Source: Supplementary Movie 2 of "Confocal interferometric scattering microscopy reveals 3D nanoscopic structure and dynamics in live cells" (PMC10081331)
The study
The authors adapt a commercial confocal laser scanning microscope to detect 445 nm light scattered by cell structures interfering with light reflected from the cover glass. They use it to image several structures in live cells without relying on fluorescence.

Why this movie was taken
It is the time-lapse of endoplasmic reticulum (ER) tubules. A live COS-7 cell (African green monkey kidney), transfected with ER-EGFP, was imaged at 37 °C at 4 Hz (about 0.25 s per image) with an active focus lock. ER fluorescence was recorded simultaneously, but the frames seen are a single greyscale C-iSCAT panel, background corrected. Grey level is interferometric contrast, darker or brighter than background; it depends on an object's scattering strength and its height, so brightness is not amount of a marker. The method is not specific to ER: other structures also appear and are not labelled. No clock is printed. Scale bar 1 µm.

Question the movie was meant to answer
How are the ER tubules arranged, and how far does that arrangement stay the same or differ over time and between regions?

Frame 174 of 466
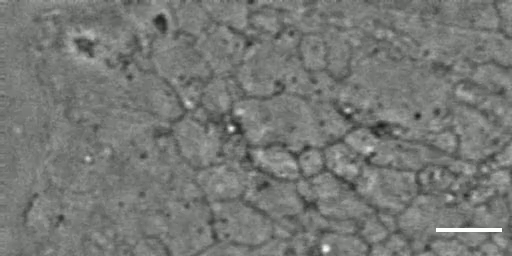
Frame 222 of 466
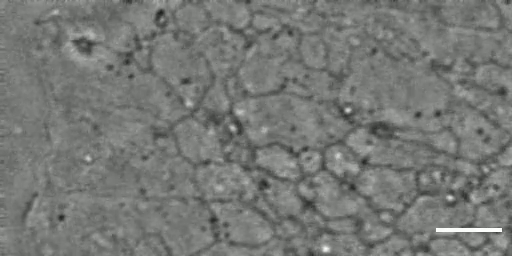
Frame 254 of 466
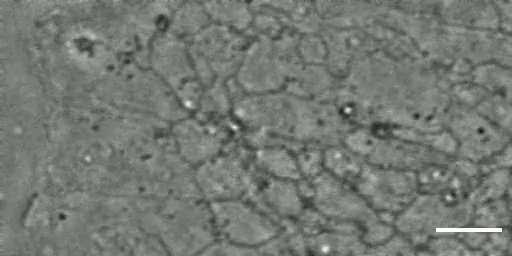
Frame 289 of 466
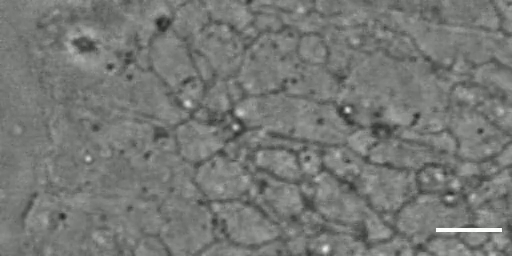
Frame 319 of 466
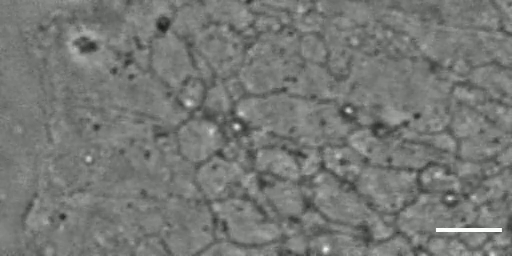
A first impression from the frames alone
A mesh wall becomes a close pair of bars that ends up lying inside one enlarged mesh. Seen: one oblique wall separates two meshes early on. From about frame 187 a second strand runs about 0.15 µm beside it. After the boundary to the upper left moves (about frames 319-391), the pair lies inside a larger rounded mesh. In frames 412-466 the two bars look short and parallel, and their upper ends are hard to connect to any wall, yet their spacing barely changes for over a minute. Inference: free tubules under line tension should retract or drift apart, so something may hold the pair, such as a shared microtubule, a linker, or a narrow sheet whose two edges give the two lines. The spacing is near the resolution limit, so an interference side fringe of one thicker object must also be considered.

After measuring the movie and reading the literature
A new ER tubule makes a narrow mesh
In this one event in one cell, the two parallel bars are most likely two ordinary ER tubules: the second grew out within about two seconds in a way the authors already label "ER sliding", and the pair then kept a steady gap for over a minute, always joined at the lower end, with the upper ends not settled.

The endoplasmic reticulum here is a net of thin tubules around open meshes. The first reader saw one mesh wall become two close bars, later lying inside a larger mesh, and suggested that something might hold the pair. What could not be tested comes first: there is no microtubule label and no ER fluorescence over time, and the test of the upper ends is mixed.

The two bars are real, in one event in one cell. For 178 frames the wall is single; in 3 of 3 averages nothing darker than about 2.5 grey levels lies 8-14 px beside a wall about 40 deep. A second line then appears and stays to the end, about 72 s if the rate is 4 Hz. It grows from the lower-right junction to the dark organelle in about six frames. Both bars have about the width and depth of a normal tubule. This rules out a side fringe and makes a new tubule the best reading (0.9).

Mid-pair spacing is 10.6-12.8 px in all 23 blocks after the first. The movie scale bar disagrees about twofold with Fig. 3, and would make tubules narrower than the paper's resolution limit; I infer a gap of about 0.35 µm.

The lower ends are joined in 8 of 8 averages. At the top, the weakest point of the path to the organelle beats a random-path null in 4 of 5 blocks for bar 2 and 3 of 5 for bar 1, but path medians beat it in only 1 of 5. Anchored upper ends are thus likely (about 0.65), not shown. Contrast depends on height, so fading need not mean a tubule ends. The bars do not move as one body: slow positions are anticorrelated, and the gap varies more than either bar. A soft tether or parallel microtubules remain untested.

Close pairs occur elsewhere: another in this movie (8 of 8 samples), and in 2 of 5 other movies opened, which may be one cell. The whole sequence was counted once.

The source paper already shows this event. Fig. 3f covers this exact area, marks the growth as ER sliding, and shows the pair in three later panels without comment. PMC11494354 describes tubule growth near 1 µm/s, tension-driven rearrangement and slowing by pinning in COS-7 cells. Only the steady gap is left unreported.

Verdict: a real but ordinary event, already plotted by the authors. The movie scale bar and panel times do not agree with the figure.

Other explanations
1. Interference side fringe of one object: rejected, <2%. No side line in 3 of 3 pre-birth averages; born abruptly with an advancing tip.
2. Wall splitting lengthwise, or a narrow sheet whose two edges give the lines: about 4%. The second line grows from one end at its final offset. EGFP for these frames is not available. Bar 1 did become shallower for frames 199-260 in the fixed-line profile, which a split could predict, but its fitted depth stayed 40-46.
3. A rigid linker between bars: about 3%. Anticorrelated slow motion and more variable gap argue against it. A soft tether is not excluded.
4. Shared or parallel microtubules setting the gap: about 6%, untested. Microtubule guidance of the growth itself is plausible (established knowledge of ER sliding). No track was seen before birth, but that test had no positive control. A 0.35 µm gap is far wider than one 25 nm microtubule.
5. Two upper ends that are truly free, held only below: about 20%. The mixed upper-end test cannot exclude this, especially for bar 1 in frames 446-466. It would still be two tubules on one junction.
(Rivals 3-5 concern what holds the pair and can overlap.)

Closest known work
Nearest opened: PMC10081331 (source) plots this very event and names it ER sliding. What is left as new is only the unannotated measurement that the gap stays near constant.
- PMC11494354 (active liquid network of COS-7 ER, opened in passages): new tubules grow at 1.09±0.75 µm/s and split meshes; tension drives junction sliding, T1 swaps and ring closure; pinning slows relaxation. Same process classes and similar speed. Differs: no closely spaced pair followed in the passages read.
- PMC8355327 (tubule dynamics, Vero and MRC5, opened in passages): nothing on paired tubules in the passages found.
- PMC6019657 (Sec61β bundling of ER and microtubules under overexpression), PMC6742417 and PMC11935122 (STED of peripheral ER): abstract only, not tested.

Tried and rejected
- Side-fringe test: negative.
- Faint straight track before birth at the later strand: none seen in three averages; no positive control, so weak.
- Common-motion test for a linker: no positive coupling. Two of three control tracks were off-centre, so only the bar-to-bar comparison is used.
- First path-continuity test had unsnapped endpoints and unfair nulls: bar 1 minimum 0.0 in 3 of 3 blocks, bar 2 minimum above the 99% null in 3 of 3, path medians below the 95% null in all. Repeated with snapped endpoints: mixed.
- First script failed on an import.
- Literature searches gave no direct match on closely spaced parallel tubules.

